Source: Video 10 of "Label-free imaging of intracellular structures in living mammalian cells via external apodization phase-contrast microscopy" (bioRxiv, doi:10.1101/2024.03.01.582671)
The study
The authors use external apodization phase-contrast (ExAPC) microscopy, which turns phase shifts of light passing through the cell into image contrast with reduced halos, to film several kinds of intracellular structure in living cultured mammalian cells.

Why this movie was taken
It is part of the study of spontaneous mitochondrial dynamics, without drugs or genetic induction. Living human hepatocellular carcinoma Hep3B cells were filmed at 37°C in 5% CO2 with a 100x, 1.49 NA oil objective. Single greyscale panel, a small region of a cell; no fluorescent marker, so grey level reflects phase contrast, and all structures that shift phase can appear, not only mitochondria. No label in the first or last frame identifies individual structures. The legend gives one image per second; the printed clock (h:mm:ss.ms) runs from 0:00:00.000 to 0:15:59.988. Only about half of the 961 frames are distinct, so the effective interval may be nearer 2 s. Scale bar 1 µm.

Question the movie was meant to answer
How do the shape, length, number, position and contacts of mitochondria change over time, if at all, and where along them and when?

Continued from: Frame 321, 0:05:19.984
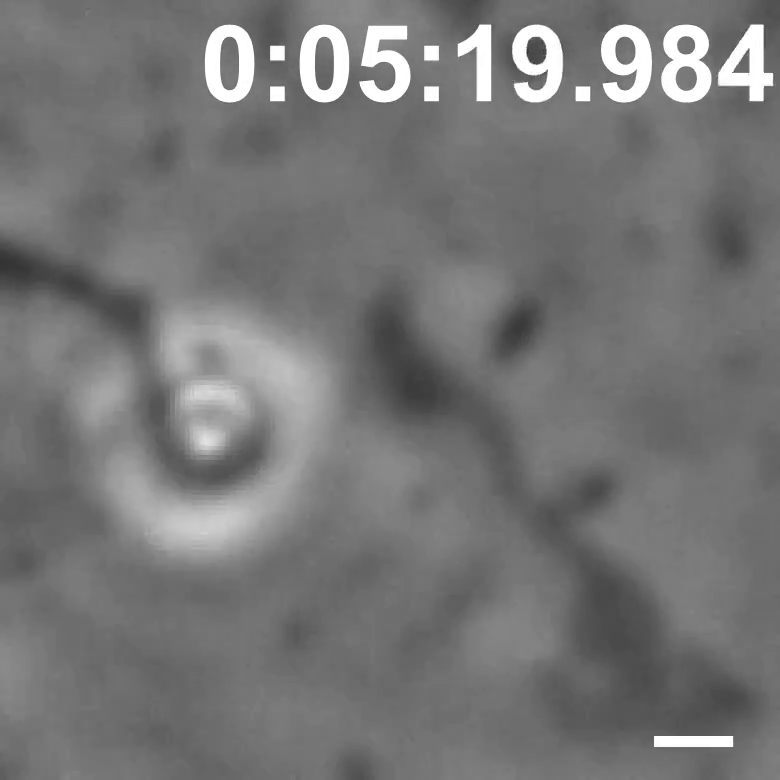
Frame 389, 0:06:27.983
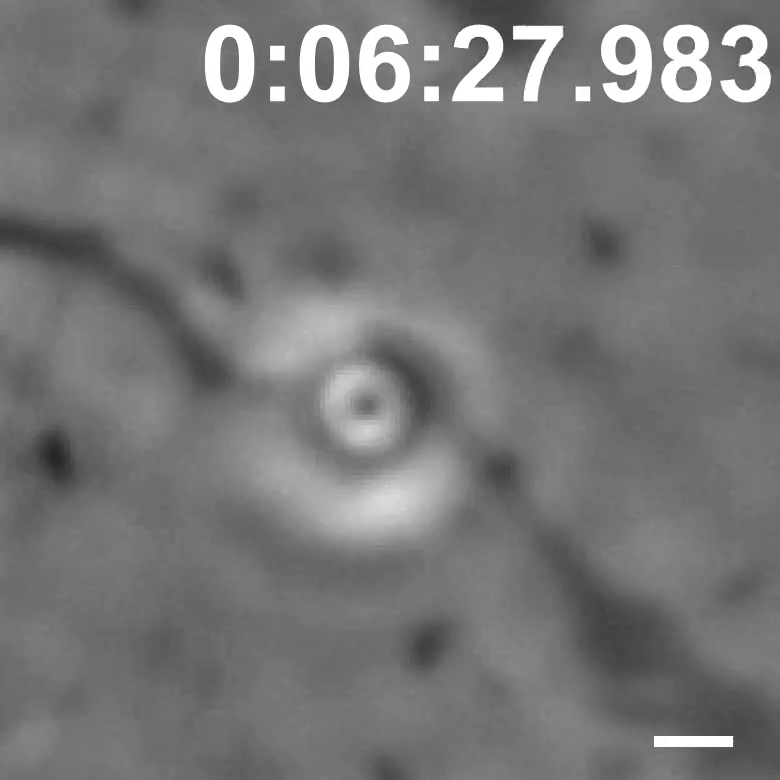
The droplet reverses, parks, then travels from one mitochondrion to the other, probably carried by a motor along a shared track. It backs up about 1.2 µm by 5:32, stays almost still until 6:16, then moves about 2.3 µm by 6:28, averaging 0.2 µm/s or more. That path continues the line of the lower mitochondrion's shaft and ends over the joined one's rear arm.

As it leaves, the lower mitochondrion's blunt tip is revealed near where it seemed to lie at 6:04, so that retreat has paused. Its sharp bend has relaxed into a smooth arch, which fits earlier pushing or tethering by the droplet. A faint strand from the tip toward the droplet could be a thin tubule or halo.

The joined mitochondrion straightens: by 5:44 its rear projection has withdrawn and the bulge has become a tapered club, suggesting axial tension. It stays continuous through 6:16. At 6:28 the halo hides most of the rear arm, and a bead with a thin stretch beside it cannot yet be called fission.

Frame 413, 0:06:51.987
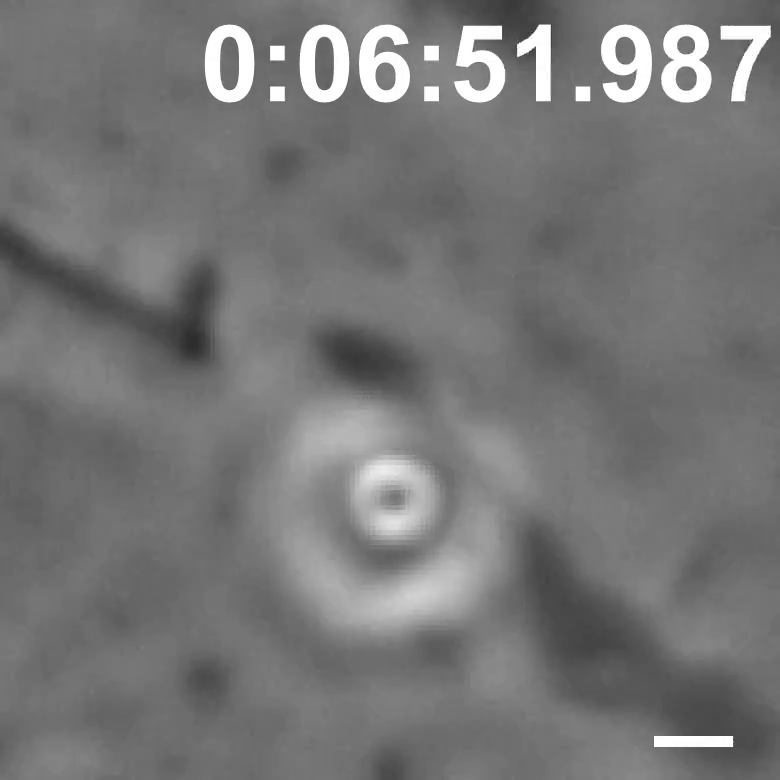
The droplet parks over the middle of the joined mitochondrion's rear arm, whose club-like end re-emerges on its other side. The droplet moves about 1.1 µm by 6:36, pauses, then shifts a net 0.4 µm between 6:44 and 6:48. The bead beside it is gone by 6:32, leaving a smooth thin arm, so that spot was not a cut. A dark strip shows at the droplet's edge after 6:36; by 6:46 it is an oval body over 1 µm long, centred within about 0.5 µm of where the club lay at 6:26. It is therefore probably that same club, uncovered rather than newly released. The droplet's halo covers the roughly 2 µm between it and the swelling's tapered end, so Drp1-driven fission there is possible, perhaps at a stretch thinned by tension, but nothing visible shows a cut.

The lower mitochondrion extends its tip about 0.9 µm by 6:40, partly perhaps unmasked from the halo. A neighbouring dense body meanwhile elongates, and by 6:48 touches the shaft as a side arm. The tip beyond it withdraws within 4 s, leaving a V, and the shaft straightens. Docking or fusion of a small mitochondrion fits, but overlap would look alike.

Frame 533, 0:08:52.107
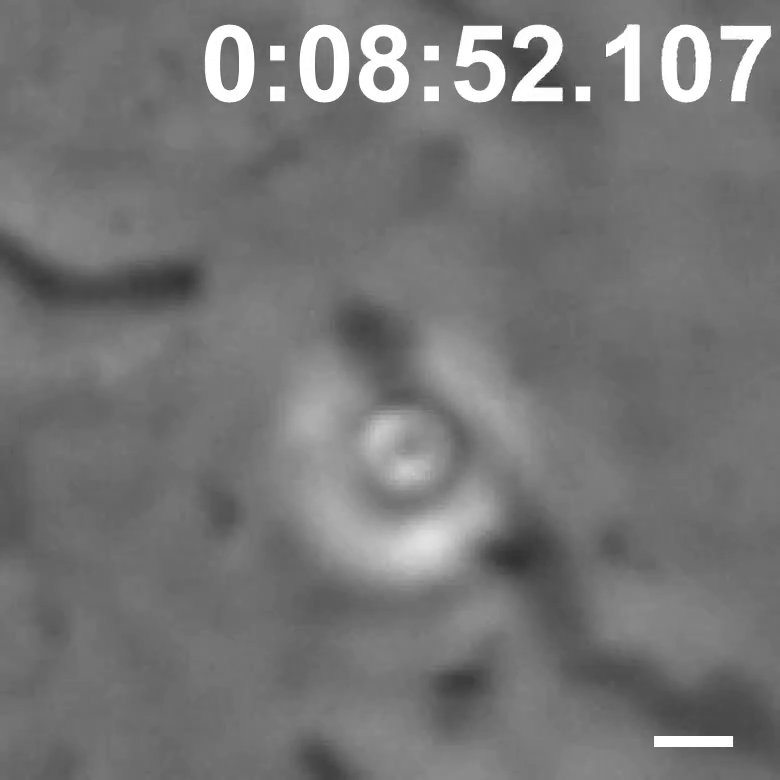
The droplet stays beside the joined mitochondrion's rear, while both mitochondria remodel. It hops up to about 1.2 µm but ends less than 1 µm from where it began. The club-like end beyond it fades into the halo from about 7:20, shows at the droplet's flank by 7:32, then is beside it again as a compact, later elongated body. This could reflect tethering; mitochondria-droplet contacts are known in other cells. A dark channel through the halo now seems to run from that body toward the main tubule. This fits an arm still unbroken beneath the droplet, although the droplet's own dark rim could imitate part of the channel.

The joined mitochondrion's broad swelling narrows by 8:32 into a slender tubule, and by 8:52 carries a dense knob at the droplet's edge. Contents redistributing, stretching or a change in tilt could produce this.

The lower mitochondrion loses its side arm by 7:12, favouring brief docking or overlap over lasting fusion. Its tip advances toward the droplet until 7:32, retreats about 0.8 µm by 7:52, then swings away and slightly re-extends, probably onto another track.

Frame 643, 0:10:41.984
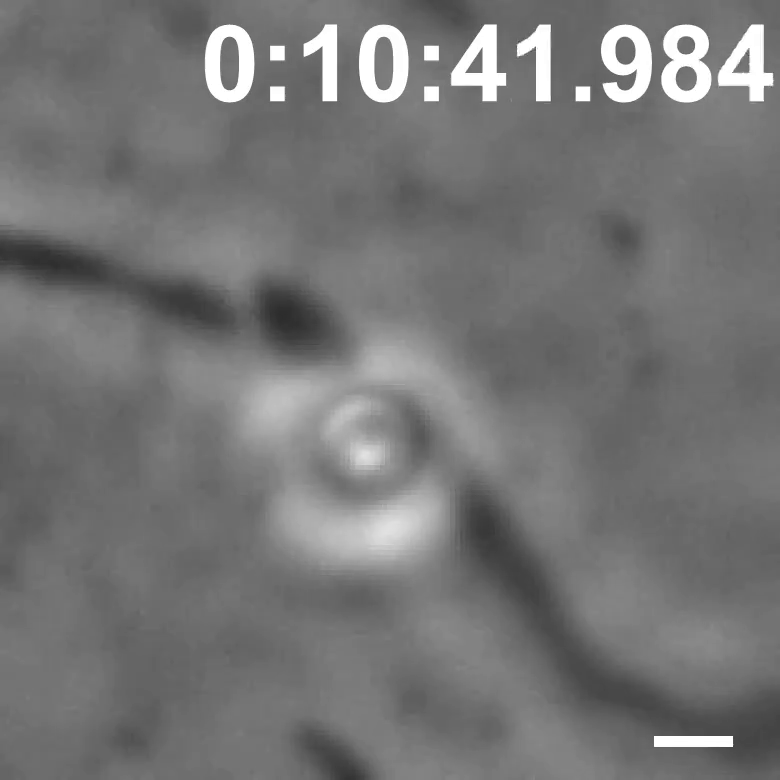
The body beside the droplet is probably a released piece of the joined mitochondrion, now being passed toward the lower one. Until about 9:48 a dark channel through the halo still linked it to the droplet's rim. The channel narrows by 10:04, and from 10:24 pale halo separates the two. Fission of the arm beneath the droplet, completed at some point before this, is now the best explanation, although the halo hides the cut itself and the body could simply be moving off the rim.

The freed body, just over 1 µm long, stretches a projection toward the lower mitochondrion by 10:24, then compacts. That mitochondrion's tip retreats and advances by roughly 1 µm several times, briefly arching near 9:48, as opposing motors or changing tension could cause. Its last advance leaves only about 0.2 µm between the two ends: possible docking before fusion, but not yet fusion.

The joined mitochondrion loses its knob by 9:10, and a bulge farther along spreads into a smooth, even tubule by 10:04, suggesting contents redistributing or a settling tilt. The droplet drifts only about half a micrometre.

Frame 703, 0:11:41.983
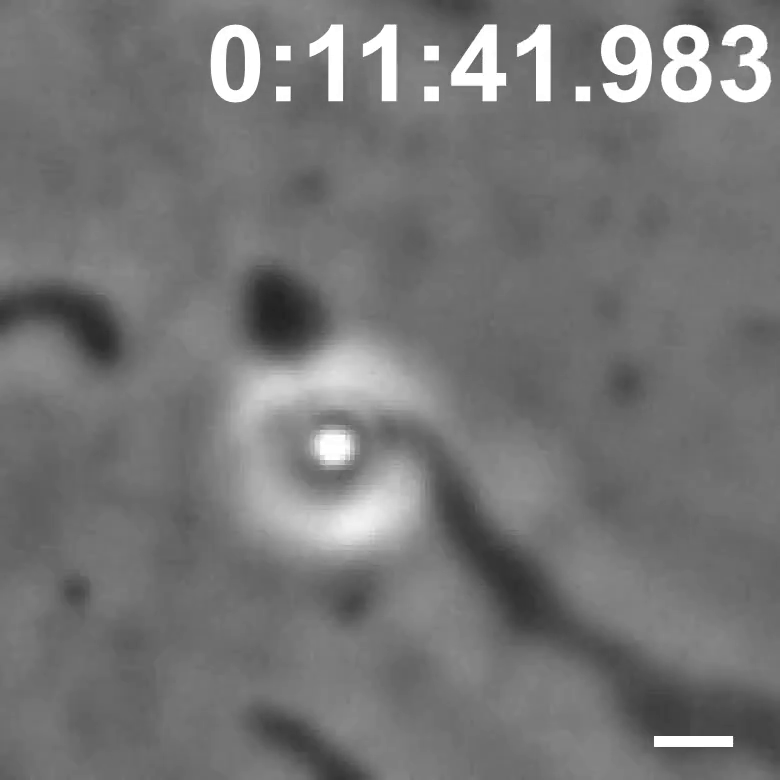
The lower mitochondrion touches the freed body, but without lasting fusion. Their ends abut at about 10:44-10:46, with no clear gap, and are apart again by 10:48. That is long enough for docking or a kiss-and-run fusion, but overlap would look the same. The lower one then thickens its tip behind a thin neck by 10:52 and pulls back nearly 2 µm by 11:00, at roughly 0.2 µm/s, faster than its earlier reversals. Dynein pulling or released tension could do this. A cut at the neck is conceivable, but the swollen tip stays attached as it withdraws and no detached piece remains, so retraction is likelier. The tip then creeps forward about 1 µm by 11:32 and arches, still roughly 1.5 µm from the freed body.

That body stays at the droplet's edge and rounds into a compact, denser form. Its staying behind fits tethering to the droplet, and argues against the handover I suggested.

The joined mitochondrion loses its evenness, with a bulge distinct by 11:42 and a broader stretch beyond, probably redistributed contents. A thin end now curves to the droplet's rim: either extension or unmasking, since the droplet's core changes and shifts about 0.4 µm. It does not visibly rejoin the body.

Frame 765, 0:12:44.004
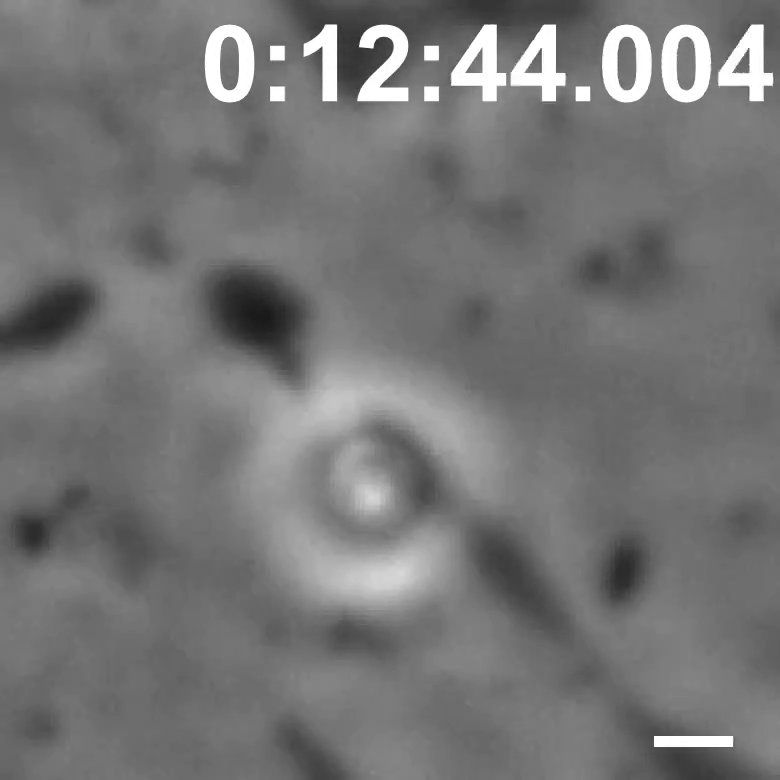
The freed body stays behind while the droplet moves away, and a tapered tail now points from it toward the droplet. The droplet barely travels until about 12:24, then shifts nearly 1 µm along the joined mitochondrion after 12:34. A nub is already visible on the body at 12:34 and lengthens during that move. A membrane tether being stretched would explain this, supporting the attachment I suggested, but the body could be extending a tubule itself.

The joined mitochondrion loses its curved end by 11:52, and a straighter arm meets the droplet's rim. Its bulge stretches out, and from about 12:24 the stretch beyond turns thin and faint. That is a possible fission site, but a faint link remains; the droplet's core changes and more small bodies appear nearby, so a focus shift may contribute.

The lower mitochondrion hooks its tip around 12:04-12:12, retreats about 0.9 µm by 12:34, then re-extends roughly 0.7 µm without its arch, still over 1 µm from the freed body. Opposing motors fit this switching.

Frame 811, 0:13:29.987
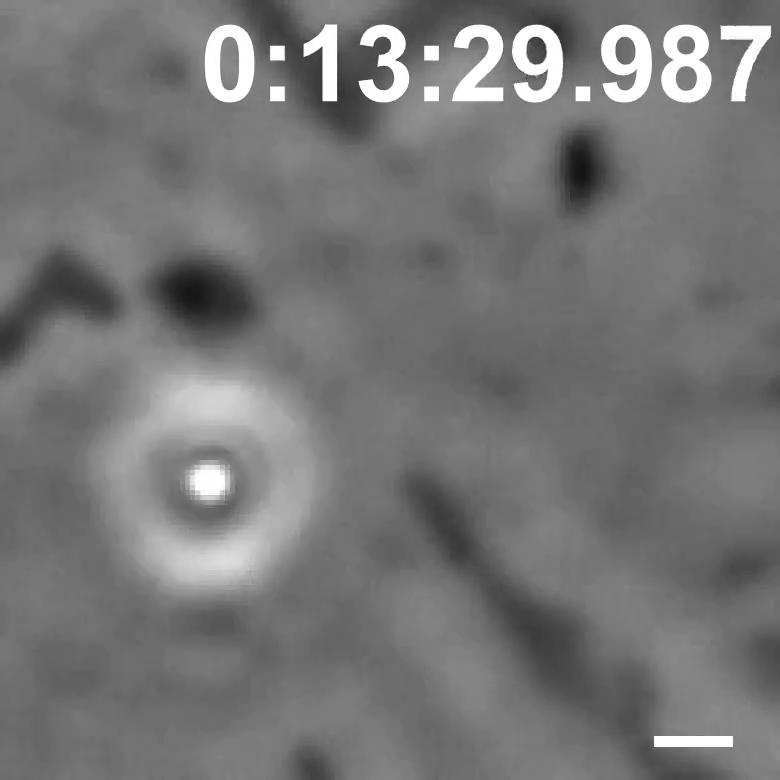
The joined mitochondrion is now clearly separate from the freed body, which supports the earlier fission. The droplet drifts slowly until 13:28, then jumps about 1.6 µm within 2 s, a burst of roughly 0.8 µm/s that a motor could produce, as could sudden release from a tether. It uncovers a free, tapered end about 3 µm from that body with no strand between them. The thin stretch farther along thickens again by 13:08 and stays continuous, so the fission site I suggested there did not divide. A short side arm near the end at 13:16 is gone by 13:30: a vesicle touching it or a brief projection.

The freed body loses its tail: the tail becomes a blob by 12:52, a separate dot by 13:00, and is lost by 13:22. It was perhaps a budded piece or a passing vesicle; its parting while the droplet barely moved weakens my stretched-tether explanation.

The body drifts about 0.7 µm toward the lower mitochondrion, whose tip rises, then bends over into a sharp arch. Their gap falls from about 1.4 to 0.4 µm, without fusion.

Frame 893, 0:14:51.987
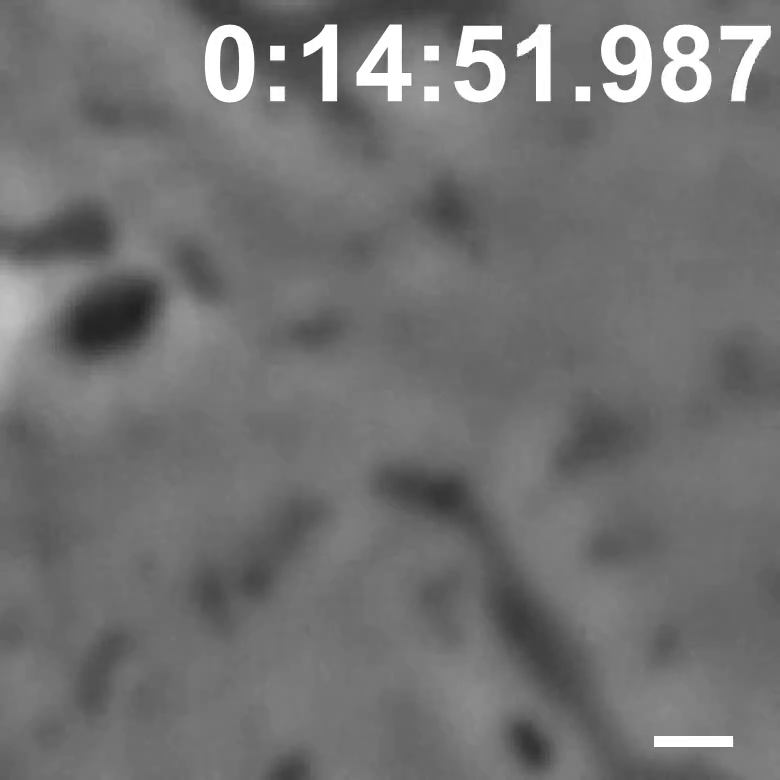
The freed body and the lower mitochondrion meet twice, but neither contact becomes lasting fusion. Between 13:36 and 13:38 the droplet runs over 2 µm across the lower one's arched tip, and by 13:42 the tip has straightened and touches the body end to end, perhaps pushed there. Contact lasts about 10 s; by 13:56 the tip has swung upward, leaving a clear gap. It touches again from about 14:20 to 14:42, yet by 14:52 a narrow gap separates them. Repeated docking or kiss-and-run fusion fits, but contact could also be mere overlap. The body keeps its compact, dense form, so no obvious merging of contents occurs. It drifts about 1.2 µm in total toward the lower mitochondrion's side, perhaps drawn along by it.

The droplet leaves view by 13:42 without the body, so my earlier tether between them is not lasting; a halo at the edge by 14:52 may mark its return.

The joined mitochondrion forms a brief side fork at 13:56, then a separate dot by 14:12: a passing vesicle or a budded piece. By 14:52 its end bends into a thickened hook above a thin but unbroken neck, possibly through tip pulling or redistributed contents.

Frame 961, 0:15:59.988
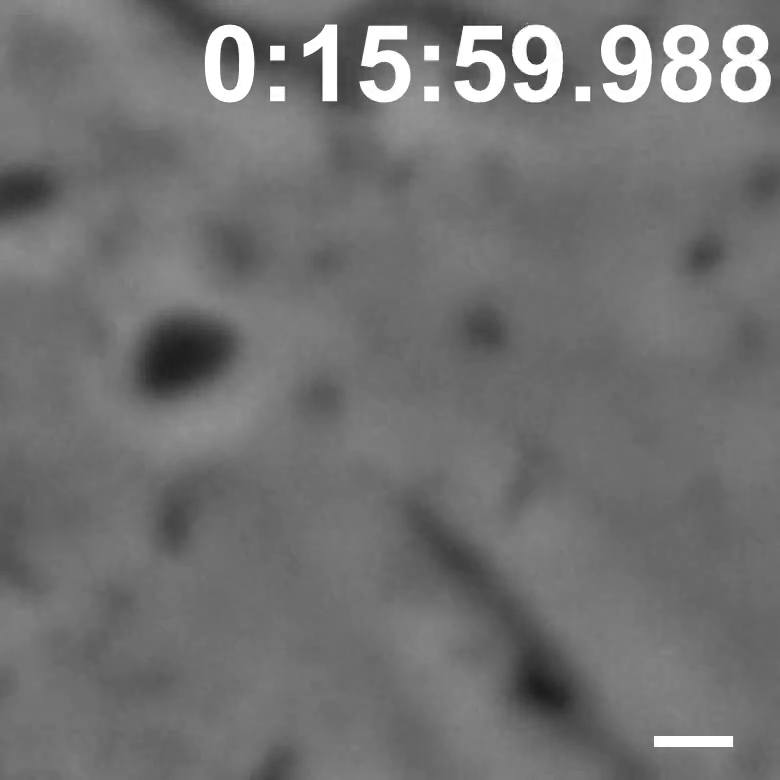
The freed body takes up a small neighbour but ends apart from the lower mitochondrion, so their repeated contacts led to no lasting fusion. A thin dense particle beside the body meets it at 14:58; by 15:00 the two form one lobed outline and by 15:02 a single compact one. Docking, fusion or overlap all fit, and the body's apparent area rises too little to tell them apart. The lower one's tip advances about 0.5 µm by 15:16, then withdraws roughly 1.3 µm, mostly before 15:36. The body drifts about 1 µm the other way, against my idea that its partner draws it along. A faint strand spans their gap at about 15:36 and is gone by 15:48: a stretched membrane link, or an edge of the droplet's halo.

The joined mitochondrion unfolds its hook into an arch by 15:04, then a straight, tapered arm; its thin neck never breaks. A small dense body nears its shaft and from 15:36 merges with its outline as a knob, by docking, fusion or overlap.

Across the movie, motion, bending and brief contacts are frequent. The early end-to-end joining is the best case for fusion and the released body the best for fission, but neither shows membrane continuity directly.

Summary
Mitochondria in this Hep3B cell move, bend and touch continually, probably pulled by motors along microtubules, while their overall number changes little. A rod extends at about 0.1 µm/s from 0:48 and joins a thread end to end by 1:36, making a tubule about 9 µm long that stays continuous for minutes. Its spur forms an apparent ring from about 1:44, which opens by 2:46. A lower mitochondrion advances, then reverses from about 3:12, typically at 0.04-0.08 µm/s, and seems to swap partners with the joined one for about 10 s near 3:35. From 6:28 a refractile body, probably a lipid droplet, sits over the joined mitochondrion's rear arm, whose club-like end reappears beyond it. By 10:24 that end looks detached, and by 13:30 a gap of about 3 µm proves it separate, though the halo hides the cut. The piece becomes compact and touches the lower mitochondrion near 10:44, 13:42 and 14:20-14:42, but ends apart from it. Swellings and necks come and go without visible breaks. In other cells, mitofusins and OPA1 fuse mitochondria and Drp1 cuts them; none is visible here.

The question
Partly answered. Shape, length, position and contacts clearly change without drugs: the frames at 0:00, 2:46 and 4:32 show a thread become a longer, branched, then swollen tubule, while the lower mitochondrion's tip repeatedly advances and retreats. Number changes are less certain. End-to-end joining at 1:36, the event for which the authors' legend names this movie, supports fusion at the tips: the pale gap darkens to the shade of the tubule by 1:44 and stays closed. The separate body at 10:42, and the open gap at 13:30, support fission in the rear arm, but the moment and exact site are hidden. Later contacts last seconds. Without matrix or membrane markers, fusion cannot be told from docking or overlap, and focus changes and organelles crossing the field edge limit length and counts.

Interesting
1. The droplet pauses for minutes, then jumps 1-2 µm within 2 s, follows the line of the lower mitochondrion, and sits over the presumed fission site from 6:28. They may share tracks, or contact may promote division; coincidence is quite possible, and the authors' separate fission movie (Video 9) shows a break with no droplet at the site. I am moderately sure of the association, unsure of any cause. Label droplets, microtubules and Drp1, and ask whether cuts cluster at contacts.

2. The freed piece rounds up, darkens and repeatedly meets a neighbour without lasting fusion. It could be a depolarised fragment excluded from fusion, or simply an organelle tilted end-on; confidence is low. In the authors' FCCP-treated Hep3B cells (Video 12) mitochondria also round up but many turn paler, which argues mildly against simple depolarisation. TMRM with photoactivatable matrix GFP would test potential and content exchange.

3. Necks and beads recover at about 2:58, 4:32 and 13:08 without division, so thinning alone seems a poor predictor of fission. In Video 9 a thin tail persists for over two minutes before it breaks, and in other cells pulling force can drive such tail fission with DRP1 (PMC10998583). I am fairly sure no lasting break followed here, less sure all were real constrictions, since passing vesicles and focus contribute. Imaging many cells with Drp1, ER and membrane markers would give the fraction that divide.

